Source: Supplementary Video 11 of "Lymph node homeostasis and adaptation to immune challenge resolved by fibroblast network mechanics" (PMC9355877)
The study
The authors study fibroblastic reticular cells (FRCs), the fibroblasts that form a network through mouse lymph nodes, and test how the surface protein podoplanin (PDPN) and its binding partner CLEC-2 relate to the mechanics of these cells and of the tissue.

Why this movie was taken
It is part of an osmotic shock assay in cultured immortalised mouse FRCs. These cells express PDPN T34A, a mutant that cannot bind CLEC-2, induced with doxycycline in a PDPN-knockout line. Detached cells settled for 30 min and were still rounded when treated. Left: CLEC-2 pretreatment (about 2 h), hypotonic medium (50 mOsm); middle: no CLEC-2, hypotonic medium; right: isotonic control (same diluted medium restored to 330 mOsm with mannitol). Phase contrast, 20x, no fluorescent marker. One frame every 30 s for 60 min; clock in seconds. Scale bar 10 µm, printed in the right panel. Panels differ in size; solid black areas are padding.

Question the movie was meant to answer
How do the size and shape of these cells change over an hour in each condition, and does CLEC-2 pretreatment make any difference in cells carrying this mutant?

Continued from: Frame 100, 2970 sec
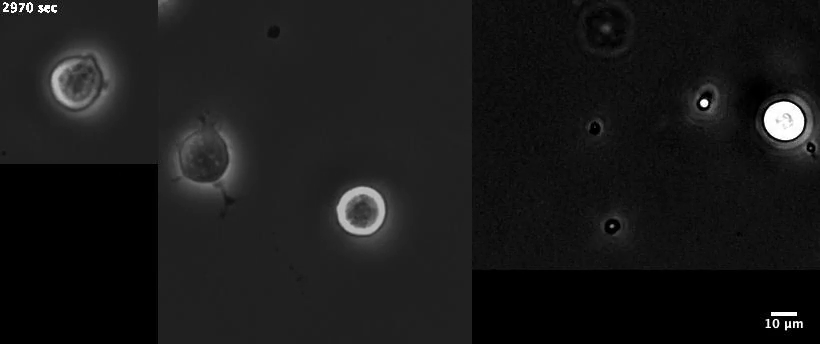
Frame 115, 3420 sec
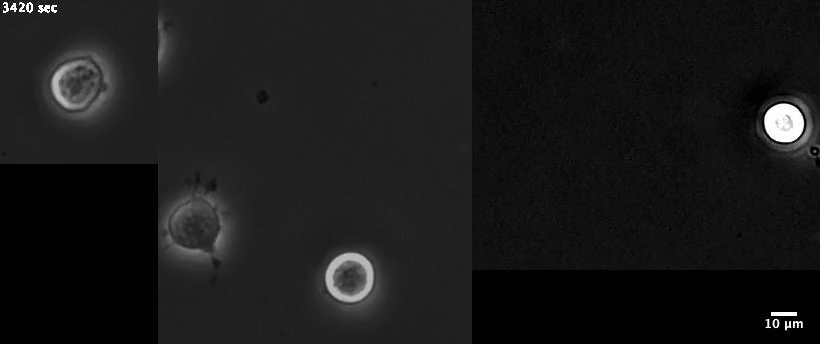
Both hypotonic cells hold nearly steady over these seven and a half minutes and converge on about 20 µm. The cell without CLEC-2 edges up from about 19.7 to 19.9 µm, with its dark centre slightly wider, so its volume recovery has stopped and may even have reversed a little, though the change is near the measurement limit. It remains wider than its starting 17.6 µm, consistent with partial volume recovery.

The CLEC-2-treated cell edges down to about 19.9 µm. Its surface peak persists for several minutes, then blunts into a low shoulder with the thin outer edge still standing off the textured body. A partly relaxing bleb, a membrane fold or slow rolling could explain this. The small knob beside it is the particle that drifted in and stuck earlier, not membrane.

The dark cell's pull reverses: its upper side rounds as the strand there gathers into a clump and thin spikes, and its body then tapers towards the lower strand. Uneven attachment explains this as readily as active contraction. Both cells without CLEC-2 shift together with nearby debris, so this is field movement, not migration.

The isotonic cell stays about 16 µm wide and refractile. With one clearly swollen round cell per hypotonic condition, a CLEC-2 effect remains untested.

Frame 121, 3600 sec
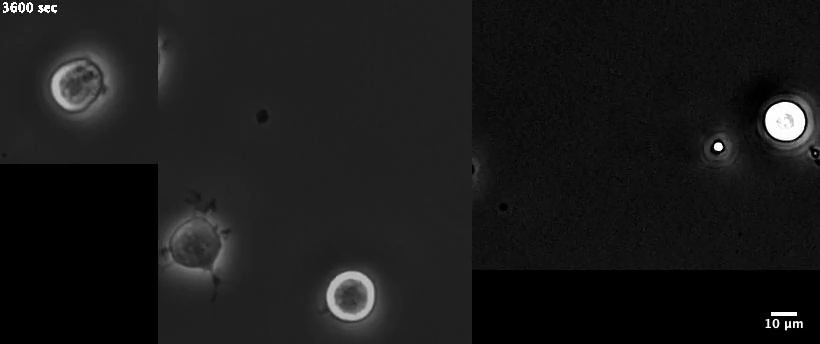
Both hypotonic cells end the hour at about 20 µm, with water entry and loss still nearly balanced over these three minutes. The cell without CLEC-2 stays near 19.9 µm with its bright rim, below its 22.3 µm peak but above its starting 17.6 µm, so it still holds about 40% more volume than at the start if spherical. The CLEC-2-treated cell is near 19.8 µm, down from 22.3 µm and close to its starting average of 19.3 µm, keeping its low shoulder and attached particle. Both have lost roughly 30% of peak volume, so slow ion and osmolyte loss probably acts in both. The treated cell returns closer to its starting size, but its oval start makes that volume uncertain. The broad similarity fits T34A's failure to bind CLEC-2, though one swollen cell each cannot establish it.

The dark cell keeps its size over these minutes while a side spike thickens into a stub and its upper strands splay, by protrusion or passive rearrangement. It is now clearly smaller and less dark than at ten minutes, which fits an intact cell rounding up or losing water better than an emptied one.

The isotonic cell stays about 16 µm, round and refractile as fragments drift past, so large, sustained swelling appears to need the osmotic gradient, not dilution alone.

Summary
Each rounded FRC is a membrane with folded reserves over an actomyosin cortex, so its size reflects water entry against solute loss and mechanical resistance. In 50 mOsm medium both measurable cells swelled. The cell without CLEC-2 went from about 17.6 to 19.2 µm by 30 s, then more slowly to 22.3 µm near 900 s, about twice its starting volume if spherical. The oval CLEC-2-treated cell rounded up from about 19.3 to 22.3 µm by 420–480 s, about one and a half times its starting volume. Both then shrank: the treated cell slowly and steadily from about 720 s to 19.8 µm, the untreated cell from about 960 s to 19.7 µm by 2430 s, after which it stopped. Their interiors dimmed during swelling and brightened during shrinkage, as dilution and reconcentration would produce. Slow ion and osmolyte loss, known elsewhere as regulatory volume decrease [PMC9399500], probably let water leave. Neither cell ruptured. The tracked isotonic cell could be followed throughout; it did not swell, but rounded up and narrowed from about 17 to 16 µm, mostly between 800 and 1800 s.

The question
The movie answers this partly. It shows rapid swelling (0–90 s), slower swelling to a peak (420–900 s) and partial shrinkage in hypotonic medium, with no swelling in the isotonic control. Shape stayed mostly round, with a small knob beside attached strands on the untreated cell (840–2220 s) and a shoulder or peak on the treated one (870–1710, 2520–3600 s). CLEC-2 made no clear difference: both cells swelled without rupture and lost roughly 30% of peak volume. The treated cell swelled relatively less, peaked earlier and ended nearer its starting size, but its oval start makes its volume uncertain. The similarity fits a mutant unable to bind CLEC-2, yet one measurable cell per hypotonic condition cannot establish absence of an effect. In the companion movie of control-PDPN cells, single cells with and without CLEC-2 also both swelled to about 1.8–1.9 times their volume and then shrank, so single cells do not discriminate there either; many cells of both genotypes are needed.

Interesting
1. Shrinkage began after about 12–16 min, while swelling was far below the ideal limit. Some of it may not be volume recovery, because isotonic cells here and in two companion movies also lost about a fifth of their apparent volume over the hour. I am confident of the narrowing, less of its cause. Test by measuring volume with fluorescence exclusion, correcting for isotonic cells, while blocking LRRC8 anion channels or myosin II.

2. The treated cell's thin edge stood off its textured body, peaking around 2970–3270 s and later blunting. Membrane may have parted from the cortex, but a fold, slack surface on a shrinking cell, or rolling is possible; my confidence is low. The knob beside it is a drifting particle that stuck at about 1300–1400 s. Test with membrane, F-actin and phospho-ERM markers in many cells with and without CLEC-2.

3. A second cell without CLEC-2 was phase-dark and spiky, then shrank from about 24 to under 20 µm and became steadily less dark as its body withdrew from strands that stayed behind. This fits an attached cell rounding up or reconcentrating from retraction fibres better than an emptied, lysed cell, though viability is unproven. Test with a membrane-impermeant dye, imaging from before the shock, and myosin inhibition.

